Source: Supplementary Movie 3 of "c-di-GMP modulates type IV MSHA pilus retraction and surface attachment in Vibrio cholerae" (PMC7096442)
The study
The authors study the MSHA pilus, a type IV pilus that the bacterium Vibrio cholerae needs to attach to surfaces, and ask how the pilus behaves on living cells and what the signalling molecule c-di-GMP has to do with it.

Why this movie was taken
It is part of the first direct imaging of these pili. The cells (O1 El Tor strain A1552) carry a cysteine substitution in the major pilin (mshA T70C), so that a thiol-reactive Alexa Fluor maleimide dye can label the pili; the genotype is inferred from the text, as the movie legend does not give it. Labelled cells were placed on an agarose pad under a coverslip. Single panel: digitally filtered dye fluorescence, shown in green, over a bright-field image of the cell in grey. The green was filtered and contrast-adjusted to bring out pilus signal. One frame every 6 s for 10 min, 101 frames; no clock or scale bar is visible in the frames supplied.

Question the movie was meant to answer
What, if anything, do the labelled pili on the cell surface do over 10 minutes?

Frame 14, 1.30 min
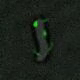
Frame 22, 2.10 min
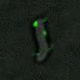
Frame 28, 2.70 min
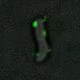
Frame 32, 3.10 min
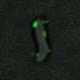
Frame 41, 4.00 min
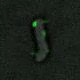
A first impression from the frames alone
One pilus retracts slowly, rests as a stub for about a minute, then disappears. The frames show this filament at about a quarter of the cell length until about 1.40 min. It shortens through 2.10-2.70, stays a small stub from about 2.80 to 3.70, and is flush with the envelope by 4.00. The near-pole pilus stays out throughout, and the opposite far-end pilus keeps its outer end in place. Type IV pili generally retract when a motor such as PilT returns pilins to the inner membrane. The inference is a machine that stalls and restarts, because bleaching is poor at explaining a steady stub followed by a quick loss. Both the slow pace and the stop near the base are worth a second look. The stall could reflect motor exchange, a load, or a special state when only a short filament is left in the secretin.

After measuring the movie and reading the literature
A pilus swings, shortens, leaves a fading dot
One labelled hair-like pilus on one cholera bacterium shortens, changes direction and ends as a dot at the cell edge that fades over about two minutes; whether the machine paused before finishing cannot be told from this processed movie.

The tests that would decide this claim could not be run: raw intensities, a z-stack, many pili, tagged motors and cells without PilT. Supplementary Fig. 1d, which shows this movie, was not available. Everything here rests on one pilus in one cell.

MSHA pili are built and withdrawn by machines in the cell wall. The first reader saw one flank pilus shorten, rest as a stub for about a minute and vanish, and proposed a motor that stalls and restarts.

The shortening is seen. The filament is 10-12 px long in frames 1-14, about 9-10 px in frames 15-21, 8.2 px in frame 22, about 6 px in frames 23-25 and a spot from frame 27. The first reader missed that it turns by about 98 degrees between frames 22 and 23. It may have come loose from the pad or glass, but I cannot tie that to retraction: shortening had begun earlier, the opposite pilus also turns at frames 14-15 without loss, and in Movie 2 a pilus turns at frame 45 but retracts only at frames 97-100.

The pause is undecided. The stub is a spot at the optical limit, so its length cannot be measured. Fitted flux falls from 371 to 252 over frames 29-36 (p=0.009), and the end is a fade, still visible at 4.00 min. Yet other measures are flat: position in frames 27-33, the 5x5 sum in frames 27-36 (p=0.77) and excess green in frames 28-38 (p=0.75). A soft shoulder fits slightly better than a ramp (AIC 246 against 250), better than bleaching-like decay (258) and better than a sharp step (267). The images were bandpass filtered, gamma corrected and percentile normalised, so none of these is a clean amount of pilin.

Tilt is a live rival for part of it: Movie 2's pilus looks short at frames 87-89 and is long again at frame 90. This one never returns.

I prefer ordinary retraction leaving an unresolved remnant, about 60%. The remnant may be a last short piece or labelled pilin at the base, since the dye also marks membrane pilin. A pause and restart gets about 18%. Other movies do not help: pili are lost in 2 of 3 opened, but the one retraction measured, in Movie 2, shows no lasting stub (0 of 1), and Movie 4's dots were judged only by eye.

The paper already presents this movie as retraction. Stalling under load is known in Neisseria. What remains new is one turn and one unproven pause.

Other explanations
1. Retraction pauses with a short piece out, then restarts (first reader): about 18%. For: x flat in frames 27-33, 5x5 sum and excess green flat, sigmoid preferred. Against: fitted flux and peak fall in overlapping windows, length unresolved, ending gradual, 0 of 1 in Movie 2.

2. Tilt or defocus as the main cause: about 12%. For: the Movie 2 pilus dims and shortens at frames 87-89, then is 16.6 px at frame 90. Against: this pilus never returns in the remaining minutes.

3. Breakage and shedding: about 5%; no fragment seen. 4. Display processing or bleaching alone: about 5%; cannot give the turn or geometric shortening, but can distort the late fade (bandpass, gamma, percentile normalisation).

Within the best explanation, a sub-case is that retraction was finished by about frame 28 and the dot is labelled pilin at the base or membrane. For: the dye labels membrane pilin, dots remain in Movie 4. Against: inward drift of about 1 px.

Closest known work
Nearest: PMC7096442 (source, opened in passages): same movie presented as MSHA retraction. Left as new: only the turn, and a possible pause seen once and not established.
PMC4264779 (opened by keyword): Neisseria pilus retraction, with stall under load and reversal at stall. Same kind of event (retraction stopping); differs in being load dependent and not a short residual piece.
PMC9815625 (opened in part; keyword search failed): same MshA T70C labelling, PilT in extension and retraction, label also in inner-membrane pilin. No stub dwell in the part read; the rest unread.
PMC6821130 (by keyword): competence pili, motor mutants change retraction speed and frequency; no near-base pause found.
PMC6762196 (by keyword): PilU acts only with PilT; functional assays.
PMC13203629 (by keyword): review of pilus imaging.

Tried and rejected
Excess-green traces: coarse and jumpy from colour compression; down-weighted, but they show a plateau against my reading and are reported. Exponential-only and sharp-step models fit worse. Flux across the turn: thresholded sum 404 to 426 but whole-region sum 268 to 110; nothing concluded. Tip release as trigger of retraction: considered and withdrawn (see best explanation). Cell-edge tracking had noise outliers; otherwise the edge moved by about 0.2 px. Supplementary Fig. 1d unavailable.

